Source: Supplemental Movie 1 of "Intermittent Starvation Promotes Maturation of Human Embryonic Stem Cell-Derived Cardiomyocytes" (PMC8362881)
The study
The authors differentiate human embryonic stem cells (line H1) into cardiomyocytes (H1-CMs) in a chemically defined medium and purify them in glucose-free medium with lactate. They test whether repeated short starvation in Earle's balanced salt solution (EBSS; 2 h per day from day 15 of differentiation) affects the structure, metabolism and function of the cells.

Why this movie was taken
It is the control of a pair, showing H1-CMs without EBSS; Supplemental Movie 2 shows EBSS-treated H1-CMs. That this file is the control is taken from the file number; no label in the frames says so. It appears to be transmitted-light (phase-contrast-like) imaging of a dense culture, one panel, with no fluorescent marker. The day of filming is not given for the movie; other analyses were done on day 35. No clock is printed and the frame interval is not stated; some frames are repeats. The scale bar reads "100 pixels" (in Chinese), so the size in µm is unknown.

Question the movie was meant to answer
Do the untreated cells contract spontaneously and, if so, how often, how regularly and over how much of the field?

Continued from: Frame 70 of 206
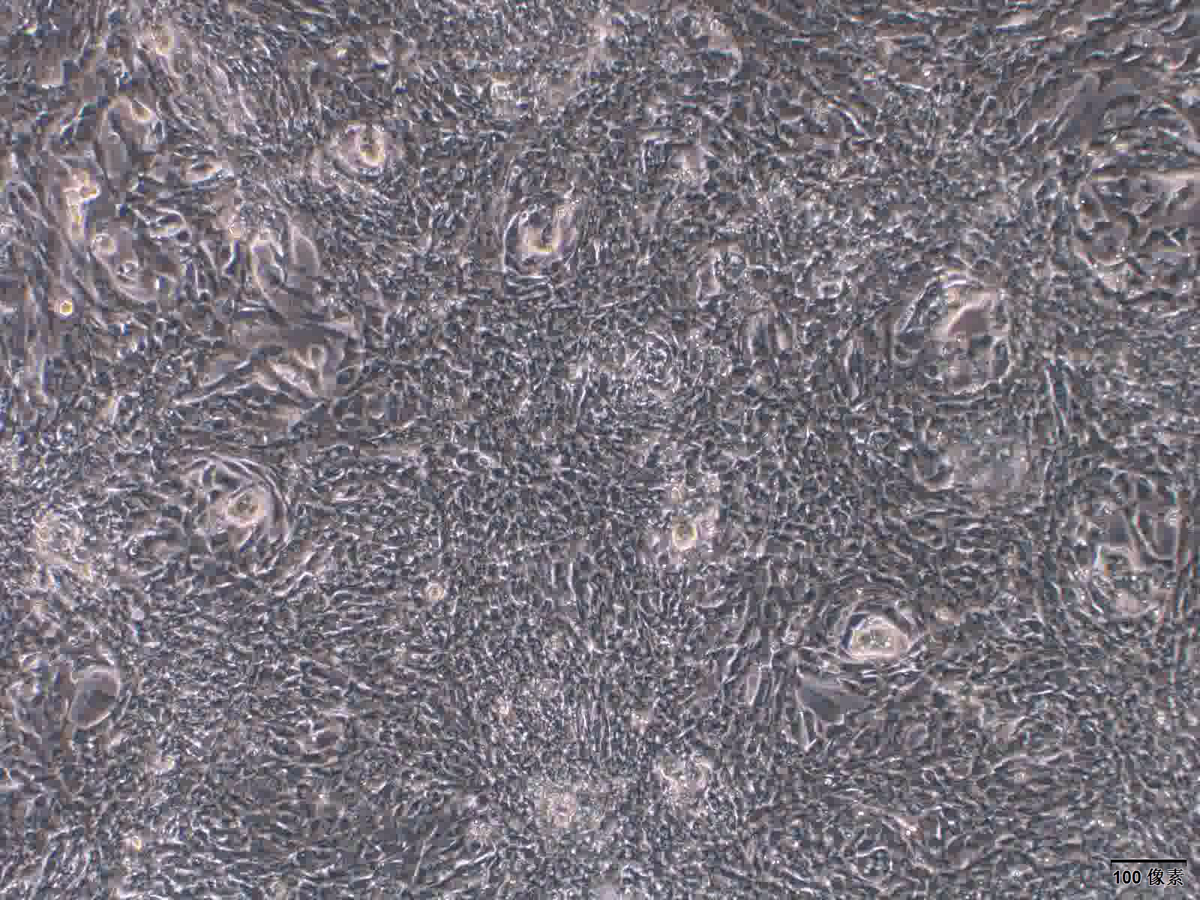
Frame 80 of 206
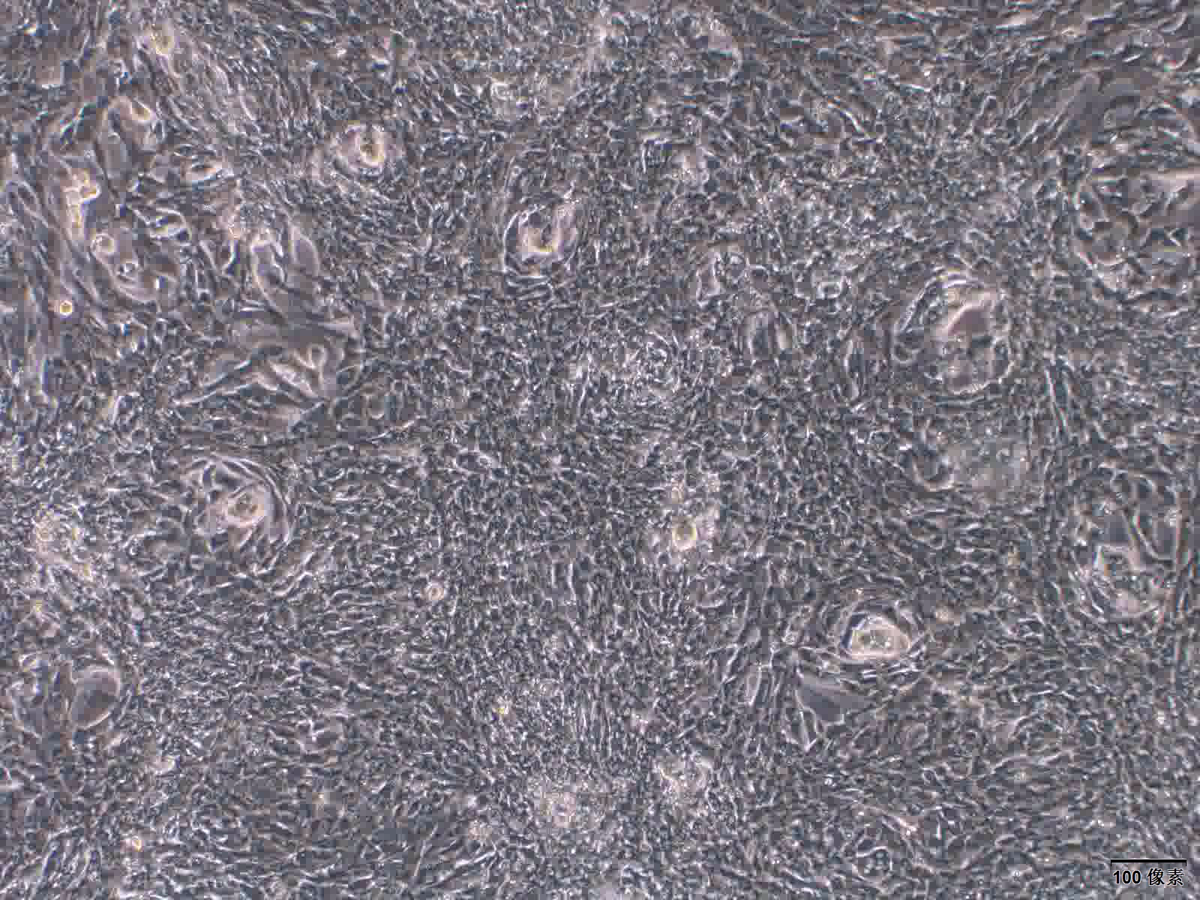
The sheet rests between its second and third contractions. The packed cells finish a small remaining recoil in the first few frames and then hold their relaxed positions to frame 80. The cells around the granular clump and beside the large flat-cell ring sit where they did in the earlier pause, so no shortening is accumulating from beat to beat.

Returning to the same resting length is a sign that the myocytes clear their calcium well enough between beats to detach most cross-bridges. If calcium stayed raised, each pause should begin from a more contracted position and the foci would slowly draw in.

The pacemaking cells are presumably depolarising toward threshold during this stretch, and the rest of the sheet is recovering its excitability. The quiet here therefore belongs to a beating cycle and says nothing against it. No new contraction starts in this interval.

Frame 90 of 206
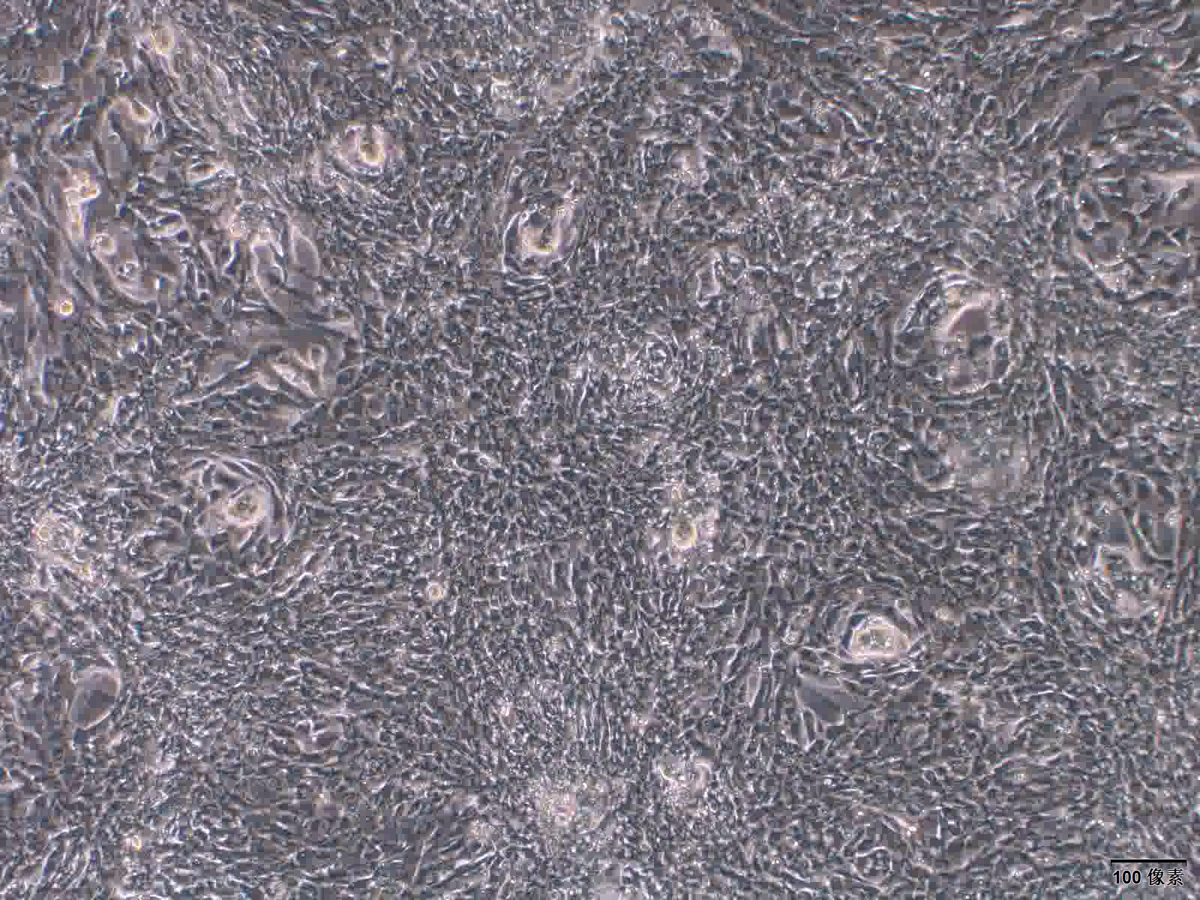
The sheet rests until about frame 88 and then begins its third contraction. The first movement is detectable at frame 89, and by frame 90 the packed cells have already covered more than half the distance toward the granular clump and the other foci. The crisper cell outlines at frame 90 come partly from a compression refresh, but the cells have also moved together in the pattern of the first two beats.

Most of the movement appears as one step, so the true speed of shortening cannot be read here. The onset can: the midpoints of the second and third contractions lie about 42 frames apart, against about 43 for the first and second.

Three nearly evenly spaced contractions point to a stable pacemaker, with one group of cells or several well-coupled groups reaching threshold at a constant rate. Which cells lead is not visible, since no voltage or calcium signal is recorded.

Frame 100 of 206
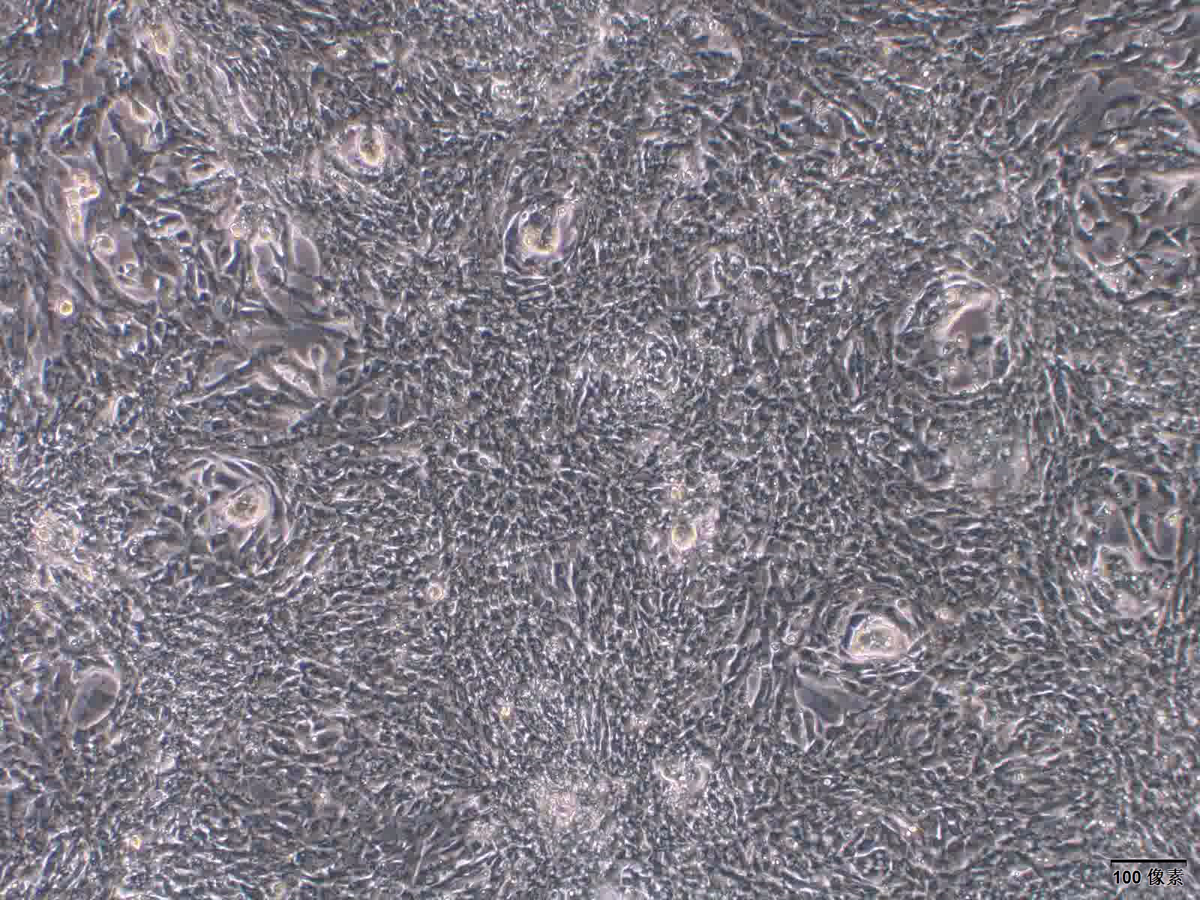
The sheet completes its third contraction. From frame 90 to frame 99 the packed cells continue to gather, quickly at first and then more slowly, and at frame 100 they are fully drawn in. The slowing approach is what would be expected as myosin force comes into balance with the rising elastic resistance of stretched neighbours and dish adhesions.

The abrupt change of outlines at frame 100 is mostly a compression refresh and adds only the last tenth of the shortening. It does not start a new beat; the cells were already contracting.

The final degree of shortening matches the two earlier beats, and the cells converge on the same foci. The flat-cell groups around the rosette on the far side of the sheet stay almost still throughout, while packed cells elsewhere move several times as far. Those flat cells are therefore either not contractile or too firmly attached to be moved; without a marker these cannot be separated.

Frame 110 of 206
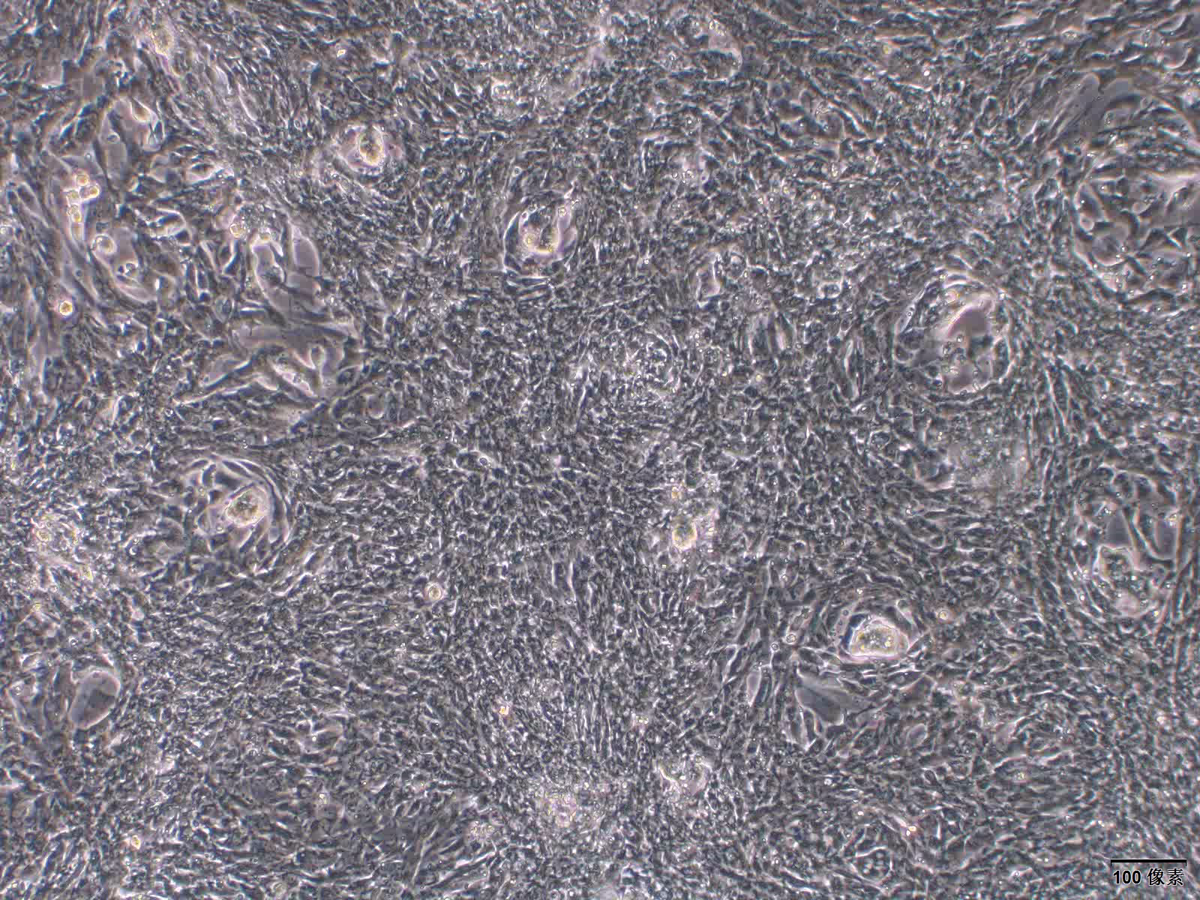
The sheet holds its third contraction to about frame 107 and then starts to relax. By frame 110 the packed cells have gone roughly halfway back from the foci around the granular clump and beside the large flat-cell ring. As at frame 70, the outlines sharpen with a compression refresh, but a matching outward movement of the cells shows that relaxation has begun.

The refresh itself recurs every ten frames and has no cellular meaning. The contractions are separate from it: they last about twenty frames, recur about every forty-three, and move cells along fixed directions toward fixed places. A coding artefact would not pull neighbouring patches in opposite directions and then return them.

Calcium is presumably now falling and cross-bridges are detaching. The plateau again lasted well over ten frames, so the cells spend nearly half of each cycle shortened, which leaves a rest of similar length for recovery.

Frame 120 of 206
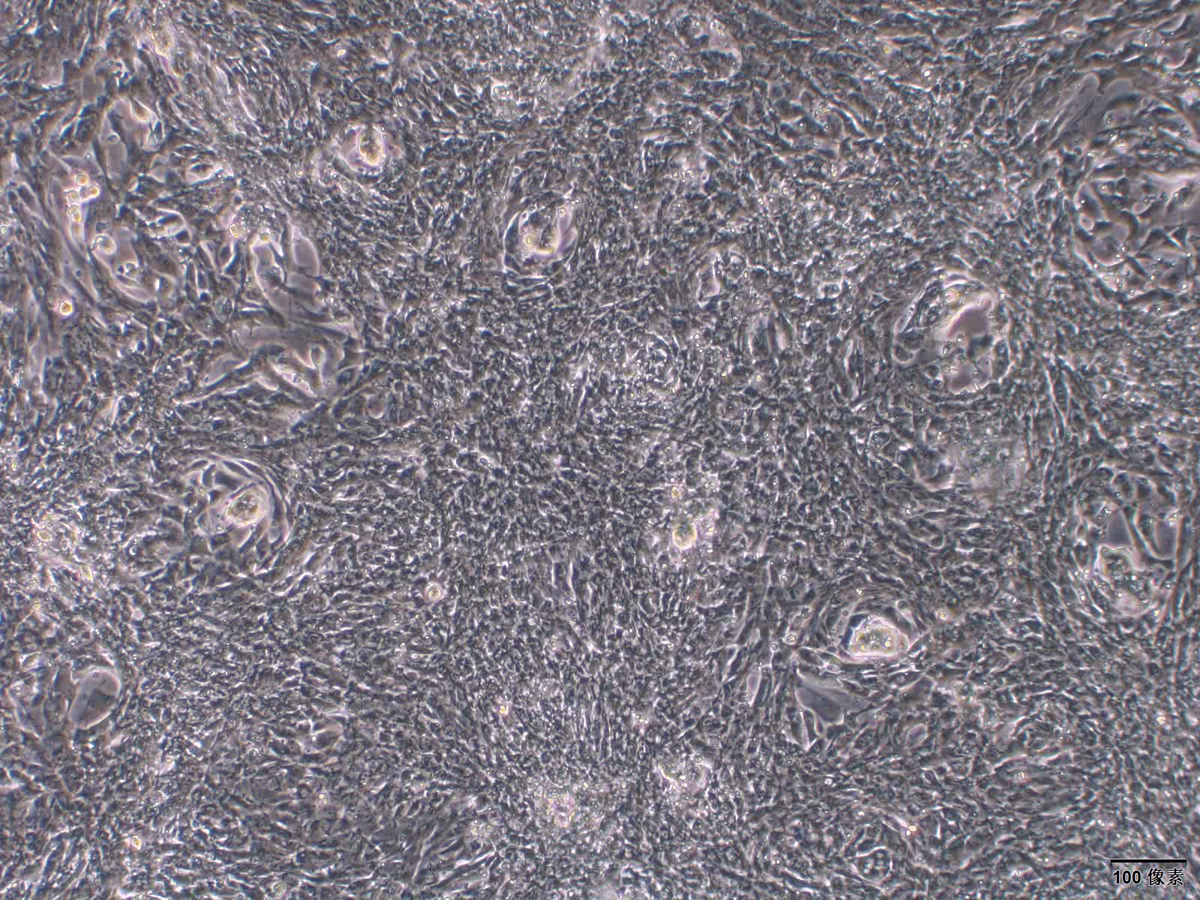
The sheet finishes relaxing from its third contraction and comes to rest. The packed cells recoil through the halfway point at about frame 112, have lost about nine tenths of the shortening by frame 115, and lie still by frame 120. The slow tail of this recoil would fit lingering calcium being cleared after most cross-bridges have detached, with viscous drag from neighbouring cells as an alternative.

The cells return to the resting positions seen before the beat, including those around the large ring of flat cells. The ring's edges and thin cells look sharper here because the images are less compressed from about frame 110 on, so this does not indicate local tension or a separate pacemaker beside the ring.

The beat as a whole lasted about 20 frames at half its height, like the first two, so its duration is as steady as its timing.

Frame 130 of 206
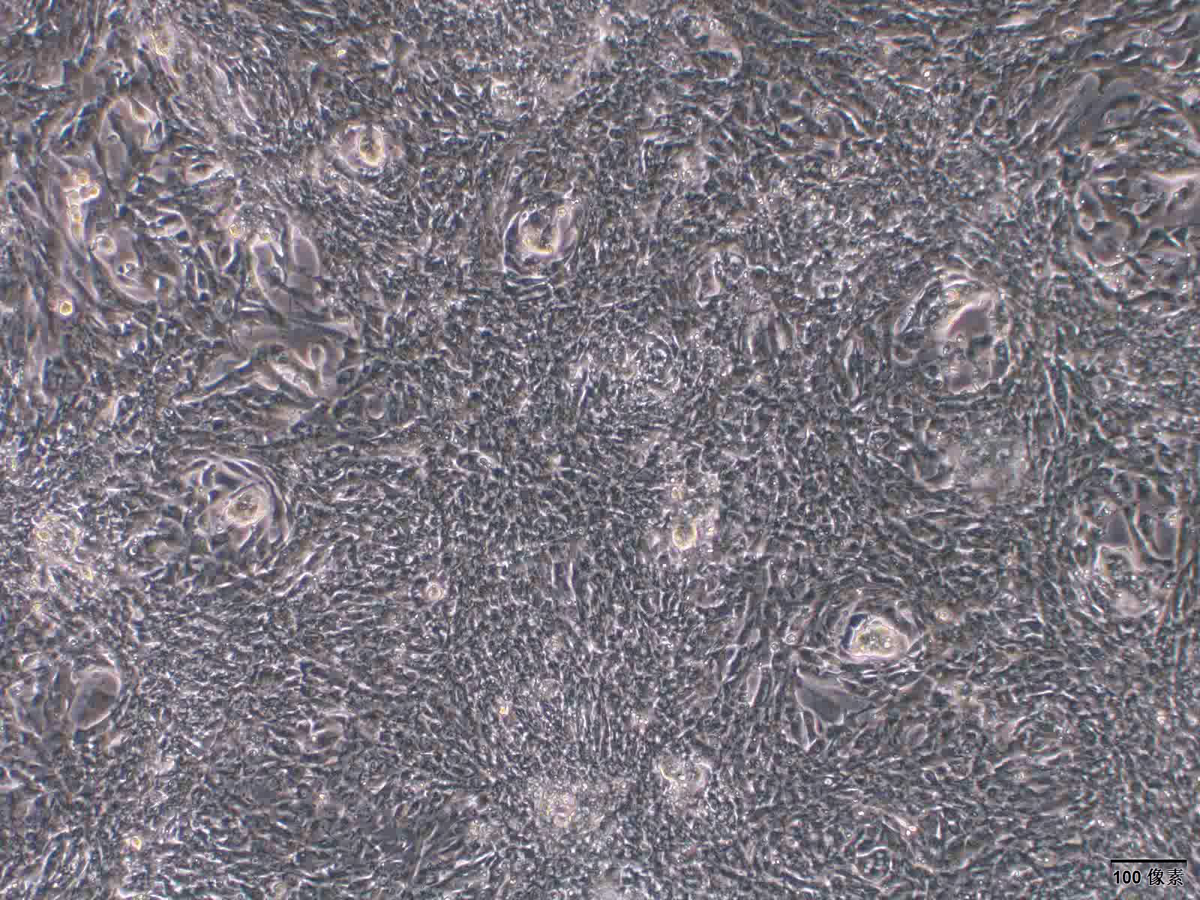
The sheet rests from frame 120 to frame 129, with the packed cells motionless to within the detection limit. At frame 130 a small shared movement toward the usual foci appears, about a seventh of a full contraction, and it probably marks the start of the fourth beat.

The rest lasts about fifteen frames once the slow end of the previous recoil is excluded. It therefore resembles the earlier pauses, and the pacemaking cells are apparently taking the same time to recover and depolarise on each cycle.

The ring of flat cells and the small cells around it look softer at frame 130 because the compression changes there, over the whole field. Nothing separates the ring from the rest of the sheet: its surroundings were quiet while the sheet was quiet. This argues against a private pacemaker in that patch and for its following the common rhythm.

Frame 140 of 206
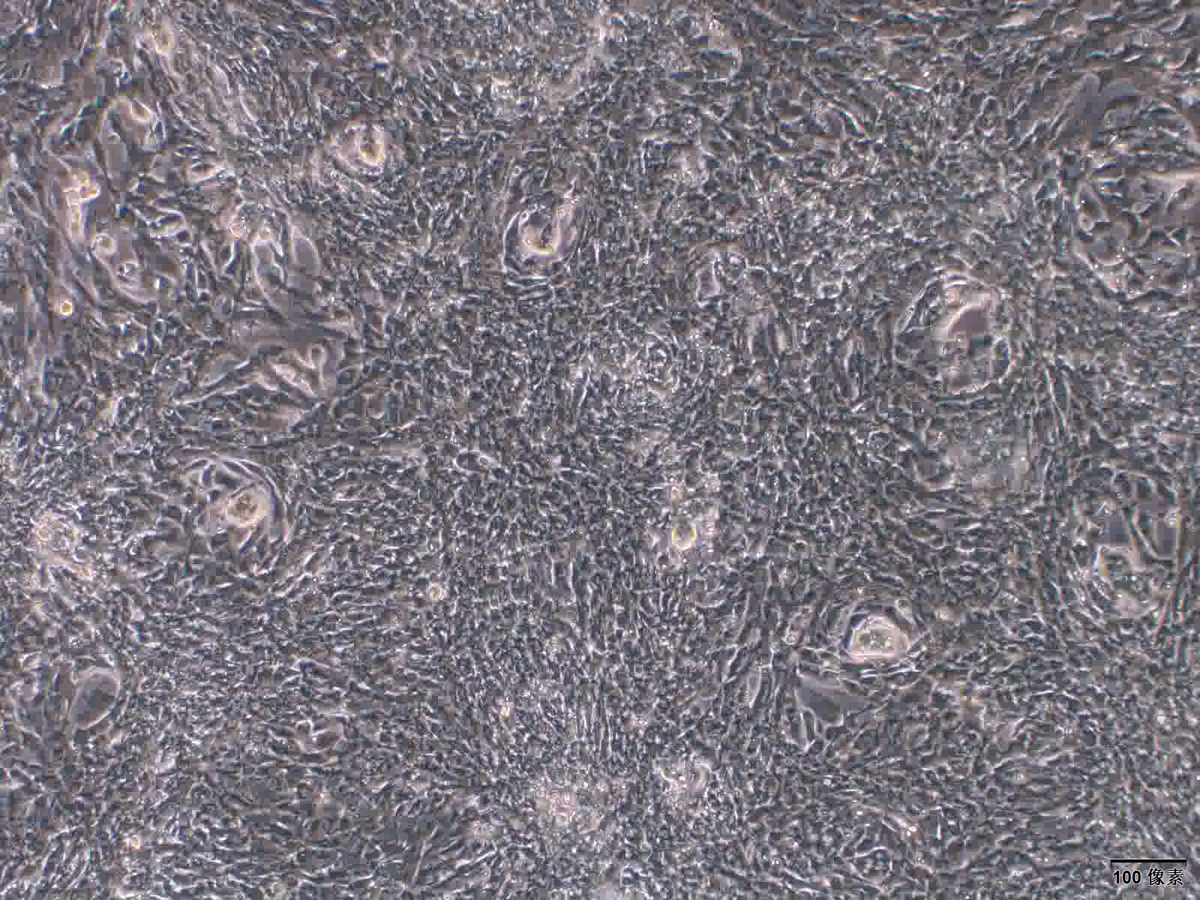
The sheet makes its fourth contraction. Starting at about frame 130, the packed cells gather steadily, pass the halfway point at about frame 135 to 136, and are fully drawn in at frame 140. The parallel bundle of elongated cells between the central rounded clump and the paired granular clumps now gives a positive answer: its cells are pulled along their long axis toward the larger granular clump, with those nearest it crowded together and those toward the central clump stretched.

Movement along the cells' axis is what myofibrils running lengthwise would produce, so at least part of this region is probably contractile muscle. Its two ends hardly approach each other because one part shortens while the other is stretched.

Shortening can be followed here over several frames and spreads over roughly ten, similar to the recoil. Separate regions start within a couple of frames of one another, so the sheet behaves as one coupled tissue.

